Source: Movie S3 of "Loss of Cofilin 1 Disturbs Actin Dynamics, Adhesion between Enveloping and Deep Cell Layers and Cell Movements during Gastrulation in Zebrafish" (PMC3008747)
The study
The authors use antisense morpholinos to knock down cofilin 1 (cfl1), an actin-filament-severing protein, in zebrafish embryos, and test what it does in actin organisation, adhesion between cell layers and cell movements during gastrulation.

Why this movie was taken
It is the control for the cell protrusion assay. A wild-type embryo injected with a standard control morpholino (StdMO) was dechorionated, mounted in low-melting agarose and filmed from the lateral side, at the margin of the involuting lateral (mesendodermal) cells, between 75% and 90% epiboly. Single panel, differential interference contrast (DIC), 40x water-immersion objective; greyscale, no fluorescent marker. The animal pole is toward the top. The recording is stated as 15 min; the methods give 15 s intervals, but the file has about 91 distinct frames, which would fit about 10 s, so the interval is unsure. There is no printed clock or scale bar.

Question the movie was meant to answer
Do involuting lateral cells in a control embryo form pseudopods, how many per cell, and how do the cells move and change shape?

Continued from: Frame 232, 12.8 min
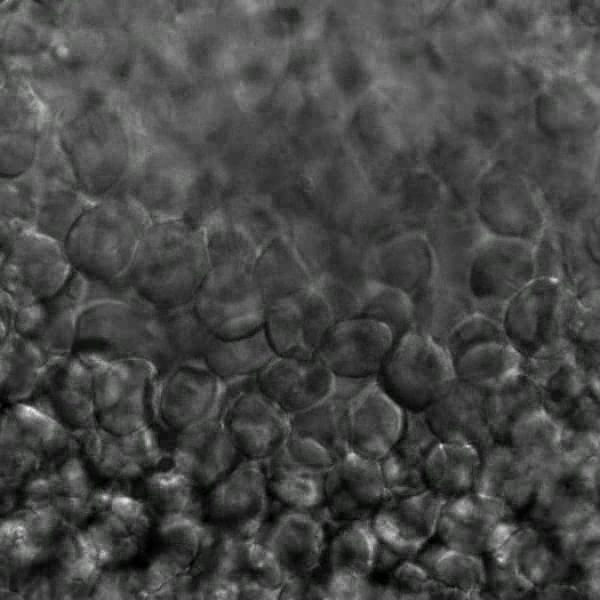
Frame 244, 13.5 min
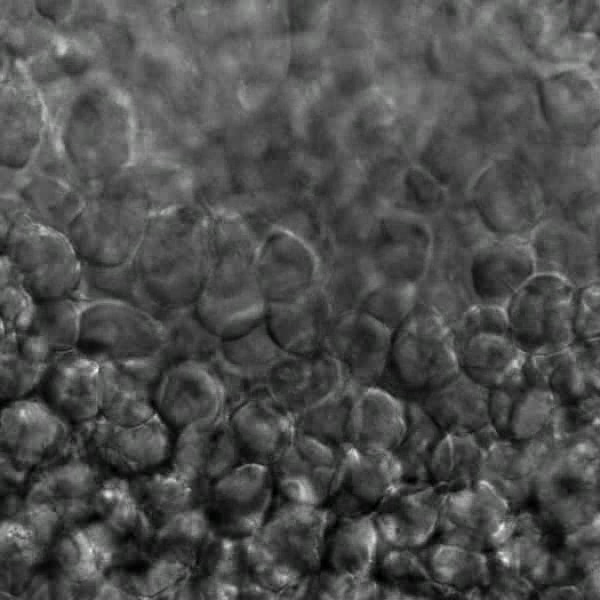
Control cells mix rounding with renewed contact, and the front cells at one end creep on by about a tenth of a diameter. The tapered mid-row cell keeps its animal-pole point until about 13.2 min and shows a broad, smooth dome from 13.3 min. The dome reaches at least as far toward the animal pole as the point did, so the cell seems to have filled out behind its tip rather than drawn it in; a focus change at that moment makes the speed uncertain. The front cell beside it shows fine wrinkles across its animal-pole end at 13.3 min, which could be a folded, extending edge or an overlapping cell.

Behind the front, the cell with the indented flank keeps that shape until about 13.3 min. The narrow strip beside it fades and its neighbour, now nearly circular, comes to lie against it, which favours a cell edge or gap over a lasting protrusion. Beneath them, a cell becomes rounder and cups its neighbour's curved base, as if adhesion were moulding the contact while tension rounded its free side. A stalk-like column appears below the circular cell from 13.2 min; it could be a trailing tail or an overlapping cell.

Nearby, an arched second-row cell resolves into a tapered lens, probably mostly through focus.

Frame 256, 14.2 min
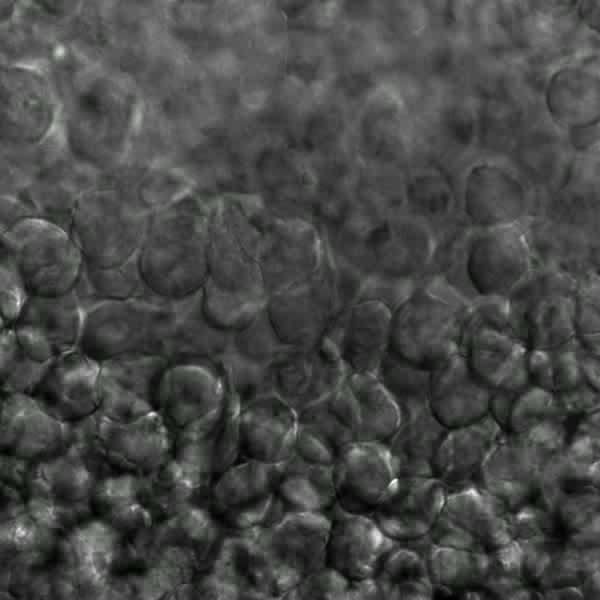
Control cells keep trading pointed and rounded shapes individually, with slight advance at one end of the row. There, the large dark cell that lay behind two front cells at 8 min now has its free edge almost level with its neighbours, so it has joined the front row. This is the best-supported intercalation so far, although one of the original flanking cells left focus on the way and a change of depth contributed.

Deep in the layer, a domed cell draws up a broad peak toward the animal pole by 13.8 min and keeps it to 14.2 min, its apex meeting the base of a slender cell ahead. Actin assembly or adhesion at that contact could pull out the peak. The cell just behind it does the reverse, losing a sharp tip and becoming nearly round, probably as cortical tension draws it in. A focus shift around 13.7–13.8 min makes the onset of both uncertain.

At the mid-row free edge, a tall, narrow cell gains an irregular, angular end by 14.1–14.2 min, possibly a small pseudopod, though overlapping edges could look similar. Nearby, a tall tapered cell becomes broad and rounded.

A curved, slender outline now flanks the circular cell above the stalk-like column, so overlapping cells seem likelier than a trailing tail.

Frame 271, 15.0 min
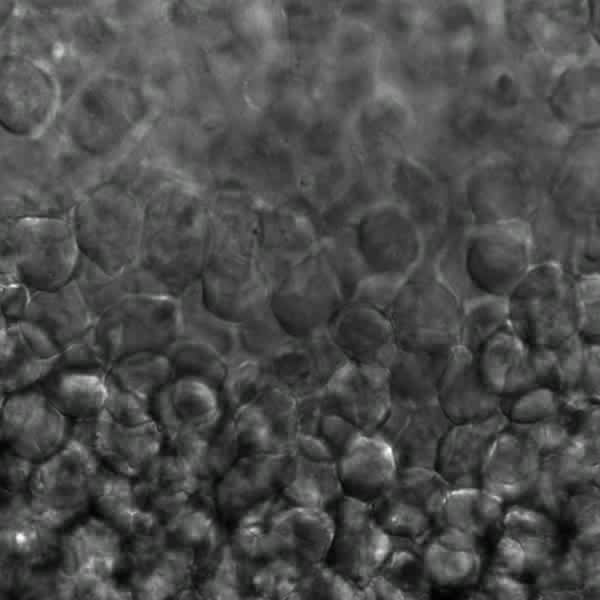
Control cells finish the movie still changing shape individually, but the front lies well ahead of where it began. In this last stretch the dark cell in the front row advances by about a quarter of its diameter and its neighbour and a cell at the opposite end by about a tenth. The rounded front cell at one end of the row flattens its animal-pole side from about 14.7 min, leaving a straight edge with corners. Contact with a cell above or uneven cortical tension probably flattens it. Just behind the front at the other end, a round-bottomed cell narrows into a blunt animal-pole extension by 14.7 min and keeps it, probably through actin-driven protrusion between neighbours. Mid-row, a narrow oval second-row cell becomes nearly circular.

Focus drifts throughout and the last image differs in many outlines, so the bottle-like neck that suddenly appears between two front cells is weak evidence of intercalation. The stalk-like column fades as a second outline rings the circular cell, further supporting overlap.

Across the movie, cells made broad, slender and at least one bleb-like protrusion, lasting from under half a minute to about two minutes, but overlap prevents a reliable count per cell. Cells that could be followed gained about one to one and a half diameters toward the animal pole.

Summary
Control involuting mesendodermal cells move toward the animal pole as a loose population, protruding, rounding up and exchanging neighbours on the way. Other work shows such cells migrate animalward after internalisation (PMC9473572) using lamellipodia, filopodia and blebs (PMC2994655); none of the molecules involved is visible in DIC. From 0 to 4 min the front row barely moved while single cells made a slender process (0.4–0.6 min), a broad pseudopod (1.8 min, withdrawn by 2.8 min) and a second slender process (3.4–4.0 min). From about 4 min, cells at one end of the row advanced steadily: the second process widened and its cell body followed by 5.5 min, the next cell made a bleb-like bump at 4.2 min, and a mid-row cell held a broad free edge from 4.7 to about 6.7 min. Later protrusions were fewer and harder to read, with rounding common near 8.0 and 12.2 min.

Individually followed cells gained about one to one and a half cell diameters by the end, near a tenth of a diameter per minute. The background texture above the front drifted slightly the other way, so the advance is not stage drift. Mid-row cells gained less or could not be followed. Focus drift and overlap make the distances approximate.

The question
The movie answers it partly. Control cells do form pseudopods: slender ones at 0.4–0.6 and 3.4–4.0 min, broad ones at 1.8 and 4.7–6.7 min, a bleb-like bump at 4.2 min and a blunt extension at 14.7–15.0 min. Cells with an identifiable pseudopod usually showed one at a time and many showed none, but overlap, focus changes and DIC's poor view of thin lamellae prevent a reliable count per cell. Protrusions lasted from under half a minute to about two minutes. Cells switched between round, angular and tapered shapes, often within about a minute, and crept animalward at unequal rates. The uncertain frame interval affects all durations and speeds, and any effect of cofilin requires the knockdown movie.

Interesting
1. Some protrusions led to advance and others did not. The cell with a slender process along its neighbour's flank moved up to the level of the tip (3.5–5.5 min), and the cell with the bleb-like bump also advanced, whereas the broad pseudopod at 1.8 min was withdrawn. Several cells advanced while round (8.3–9.8 min). Contact with a neighbour ahead may decide whether a protrusion gives traction. Confidence is low to moderate, as few cells could be read. Mosaic membrane and F-actin labels, with 3D tracking, could correlate protrusion type and contact with displacement.

2. Second-row cells often tapered between front cells, then rounded up (5.7, 8.0 and 12.8 min), but one large dark cell moved from behind two touching front cells at 8 min into the front row by about 14 min while those neighbours parted. Intercalation may depend on front contacts loosening rather than on a wedge-shaped tip. Confidence is moderate for this cell and low for the cause, because one flanking cell left focus. Sparse labelling and confocal stacks could measure success rates, with and without mild E-cadherin reduction.

3. The front changed from a nearly continuous row at 0.0 min to a staggered group with gaps by 15.0 min, because cells toward the two ends moved on while parts of the middle lagged. Unequal traction, or a curved embryo cut by a drifting focal plane, could produce this. Confidence is low to moderate. Imaging E-cadherin and membranes through the full depth, with an extracellular dye to mark gaps, would separate these.

